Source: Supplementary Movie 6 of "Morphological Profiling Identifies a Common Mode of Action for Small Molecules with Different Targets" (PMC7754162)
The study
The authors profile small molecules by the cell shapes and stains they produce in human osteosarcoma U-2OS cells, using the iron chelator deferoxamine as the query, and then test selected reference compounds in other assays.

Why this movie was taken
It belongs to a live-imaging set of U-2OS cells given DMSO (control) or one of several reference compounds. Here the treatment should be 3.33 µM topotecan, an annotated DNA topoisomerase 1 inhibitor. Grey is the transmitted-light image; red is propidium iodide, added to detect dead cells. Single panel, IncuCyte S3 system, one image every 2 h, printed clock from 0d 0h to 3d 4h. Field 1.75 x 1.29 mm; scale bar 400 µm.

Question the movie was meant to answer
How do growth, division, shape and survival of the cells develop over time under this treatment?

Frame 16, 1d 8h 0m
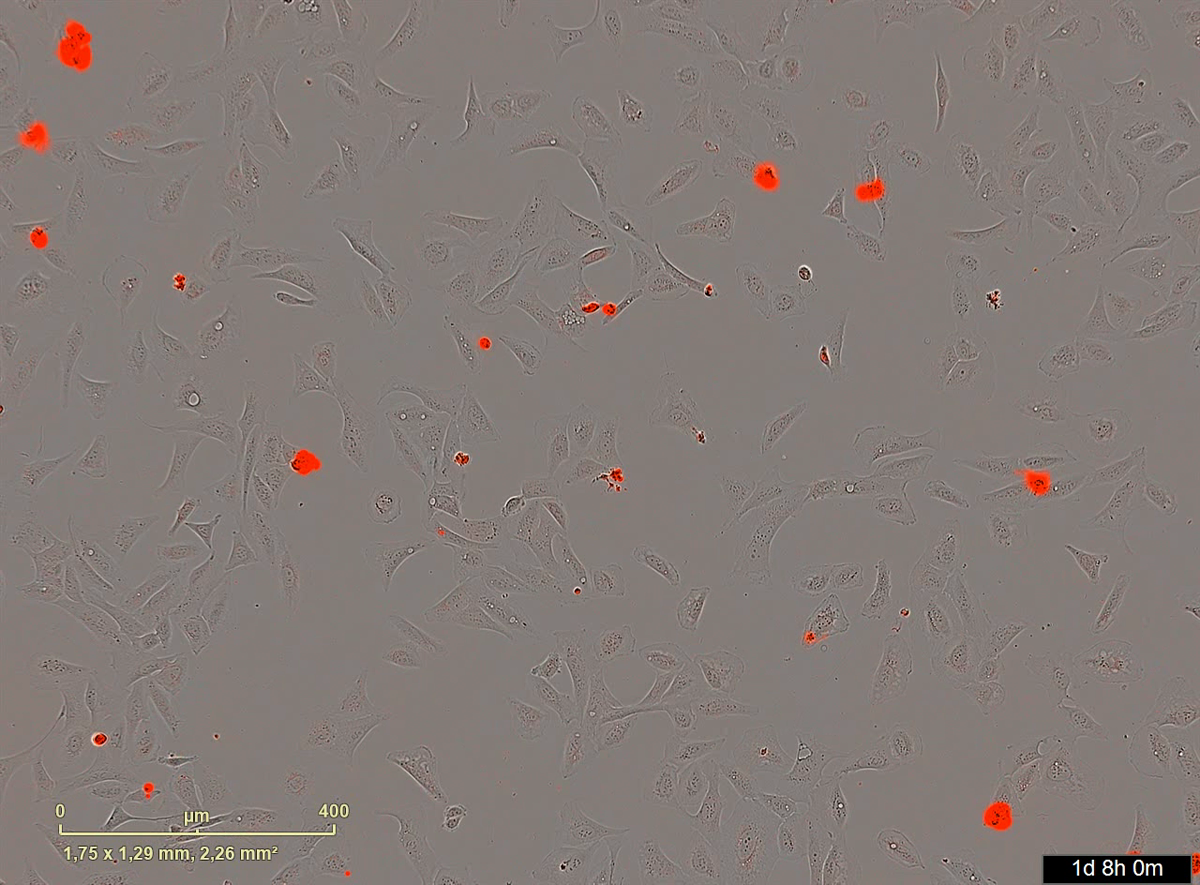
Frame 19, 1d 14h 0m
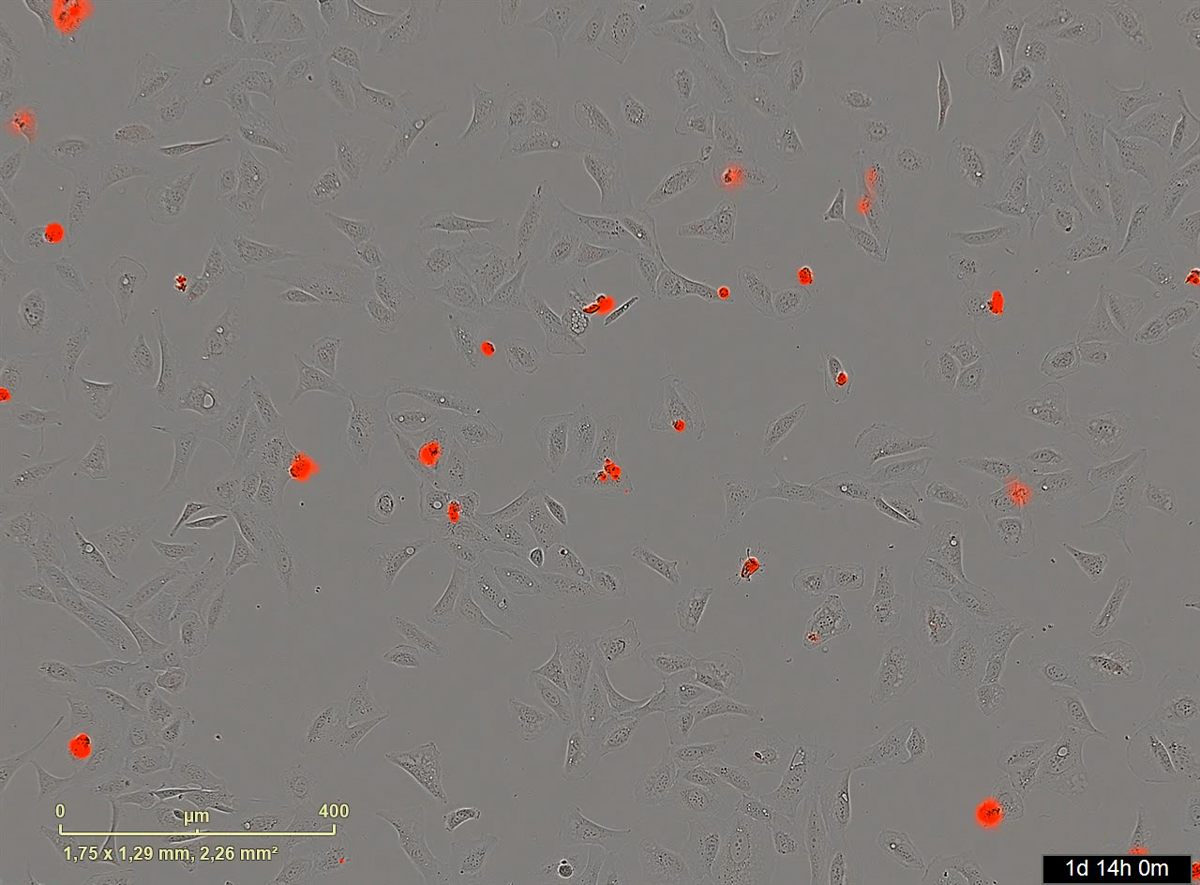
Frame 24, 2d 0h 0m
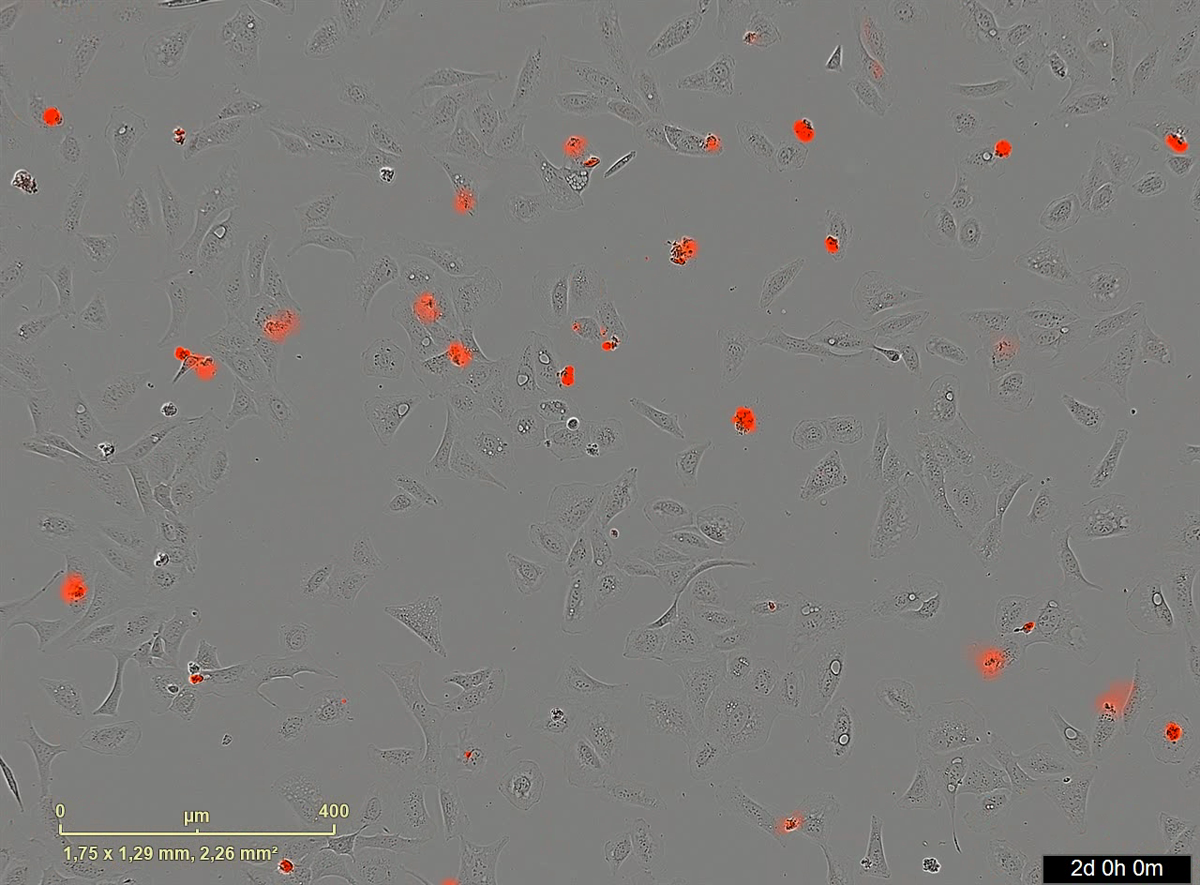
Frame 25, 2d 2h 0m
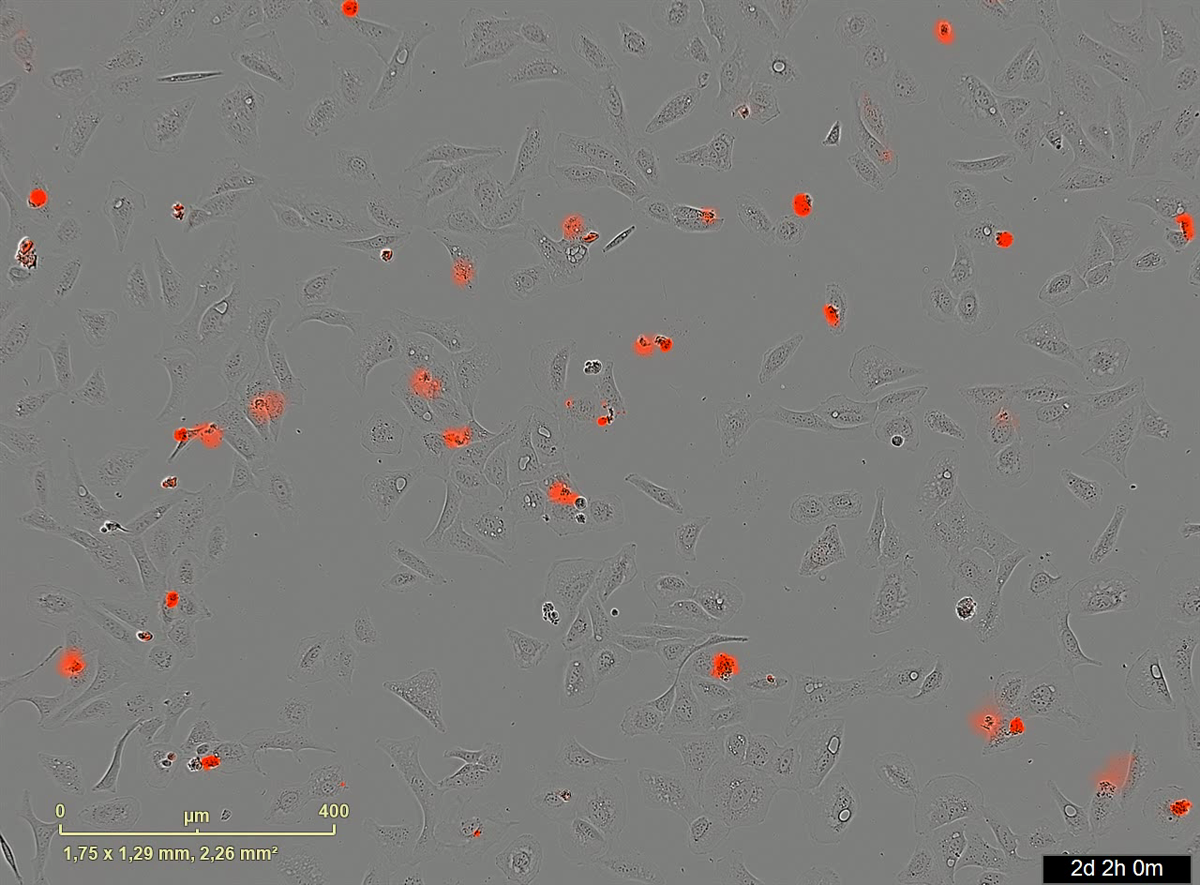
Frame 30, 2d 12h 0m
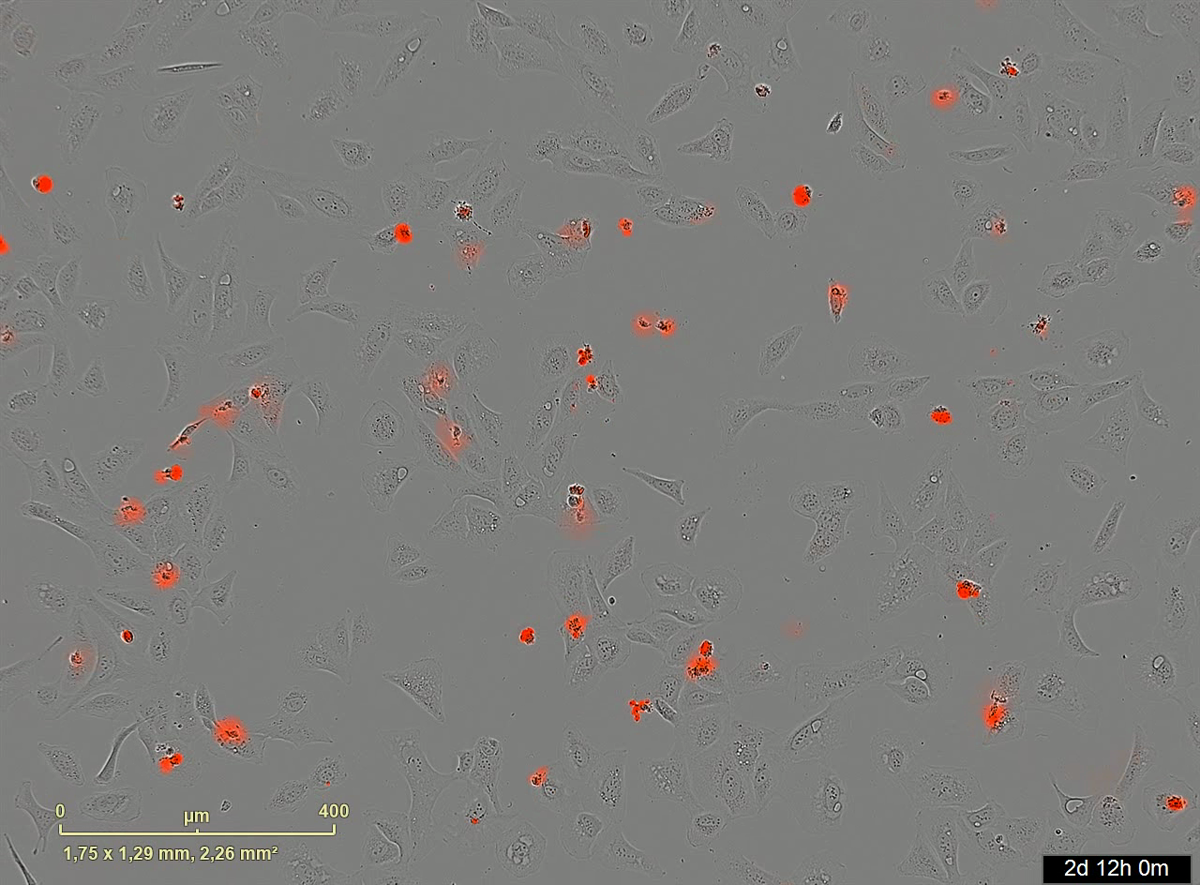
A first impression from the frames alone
Cells that hold or adjoin a corpse often die or condense later themselves. Seen: a corpse at 1d 8h sits against a flat neighbour, the label spreads toward that neighbour by 1d 18h to 1d 20h, and a blebbing cluster is at that place at 1d 22h, leaving two labelled bodies side by side at 2d 2h. In the centre, a cell carrying a corpse at its end from about 1d 8h becomes labelled over its length by 2d 8h, then a dense body with clear vacuoles by 3d 4h. The cell that pulled in the process-tip corpse stays spread for well over a day, then contracts with label at 3d 0h and is replaced by a strongly labelled body at 3d 4h. Inference: either corpse uptake or contact burdens an already damaged cell (lysosomal stress, released signals), or the pairs are related cells with shared damage that die in sequence. Counter-examples exist (the fan-shaped cell and the granular cell near the right edge do not visibly collapse), so this is a small, selected set in a field where death is common.

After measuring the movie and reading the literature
Corpse-holding cells sometimes die; cause untested
In a drug-treated cancer cell movie, 5 of 16 places where a live cell bore a dead neighbour later collapsed and 11 did not, while deaths across the field fell no nearer to corpses than chance, so harm from corpses is neither shown nor excluded.

The test that would decide this, a death hazard for contacted cells against density-matched uncontacted ones, was not done, and the two partial tests disagree. Whether corpses harm their hosts is therefore undecided.

The first reader saw three cells that touched or held a dead neighbour and later collapsed. I stabilised the movie, which jumps by up to 138 px, and followed each case. Two of three end in visible death. The flat neighbour of the long-tailed cell carries the corpse over its body, blebs at frame 23 and leaves a second stained body. In the upper left, the tip corpse is broken up in an overlapping pair and one of the pair dies at frame 36; which one held the debris is unresolved. The third, central cell shrinks and becomes vacuolated but never clearly dies. Much of the 'spreading label' is glow from the corpse.

Of 26 corpse tracks at frame 20, 16 sites could be scored by eye: 11 hosts stayed spread and 5 sites collapsed. A rough field rate is 37 in about 300 cells. That leans toward greater risk, with odds ratios of 2.3-3.4 and p of 0.14-0.025 depending on scoring. The scoring was unblinded, included the three pre-selected cases, and counted sites rather than individual hosts.

Across the field the lean disappears. Of 46 verified deaths, 6 lay within 36 µm of an earlier corpse against 6.7 expected, and 18 against 19.0 within about 88 µm, with simulated power near 0.9 for a threefold odds ratio. Looking two frames back, 8 against 6.4 (p=0.31). An earlier version, discarded because it mistook vacuoles for corpses, leaned slightly toward closeness. The test measures proximity, not uptake, and cannot see faded ingested corpses.

One pair of three, the central one, is a pair of sisters: the division is seen at frame 7. The left-lower pair overlapped from the start, but its origin is unresolved. Lineage is thus a concrete alternative, though not shown to cause the sequence. Under cisplatin, sister death times correlate while distance alone does not explain shared fate. Neurons dying after touching corpses are the nearest precedent.

Other movies contain corpses, and in roscovitine many surrounding cells persist, but no rates were counted. The paper plots only total confluence and dye signal; Figure 5 and the passages read do not mention corpse contact.

Most likely these are largely independent deaths, some in related cells. A moderate effect of corpses remains possible.

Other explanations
1. Corpse uptake or contact raises host death: about 25%. For: sequence A, 5 of 16 collapsing sites and the associated odds ratios. Against: no spatial excess in 46 deaths, 11 of 16 sites not collapsing. No lysosomal, caspase or uptake readout exists in this movie.

2. Relatedness makes pairs collapse in sequence: a contributor within the best explanation, not separately measured. For: 1 of 3 pairs are sisters by direct view (B); published sister similarity. Against: B's second death is not shown and its visible shrinkage starts about 22 h after the first death; A's overlapping two-nucleus unit at frames 1-9 is unresolved; C's relation is unknown.

3. The second body is another corpse or an incoming cell: not the case in A or B (2-h tracking); unresolved in C; at c3 a red corpse does arrive suddenly at frame 33. About 10% for C.

4. Dye glow read as host labelling: explains the 'label spread' in A and 'labelled over its length' in B, but not the blebbing in A and C.

5. Stage jumps giving false matches: removed by registration.

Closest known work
Nearest: PMC3312890 (passages opened): 21 of 26 neurons that touched free-floating corpses died, most within 4 h; never seen in glia. Same: death after corpse contact, in time-lapse. Differs: injured neural culture without drug; here 5 of 16 sites.

PMC6299096 (passages opened): under cisplatin, sister death times correlate (about 0.64, 93 pairs) and equally near unrelated cells do not share fate to the same degree. Differs: drug, colon cancer line, no corpse scoring.

PMC6006149 (passages opened): treated cancer cells engulf and kill live neighbours; there the engulfed cell dies, not the host.

PMC11639682 (passages opened): ferroptosis spreads in ordered waves, apoptosis with less spatial order.

PMC6695441 (abstract opening only): non-professional engulfment is general.

Left as new: only anecdotes in topotecan-treated U-2OS cells (A, C and the shrinkage in B); no new principle is shown.

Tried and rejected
- Registration with a library option failed; replaced.
- First spatial test used texture as well as red to mark corpses; its overlay marked vacuoles of living cells and dying cells, so it was replaced. It leaned slightly toward closeness (mean rank 0.43; 19 vs 16.6 within 20 px, p=0.27). Because I changed the test after seeing this, a check is not a pre-planned test.
- Automatic red onsets were not used alone: fragments, drifting corpses and halo splits give false deaths.
- The Fisher comparison used estimated cell numbers and three alternative scorings, unblinded.
- A check's sensitivity was shown by simulation only, not on a movie with known spreading death.
- Relatedness was settled in 1 of 3 pairs.
- Not run: matched hazard analysis, blinded rescoring, host outcome counts in the other movies.

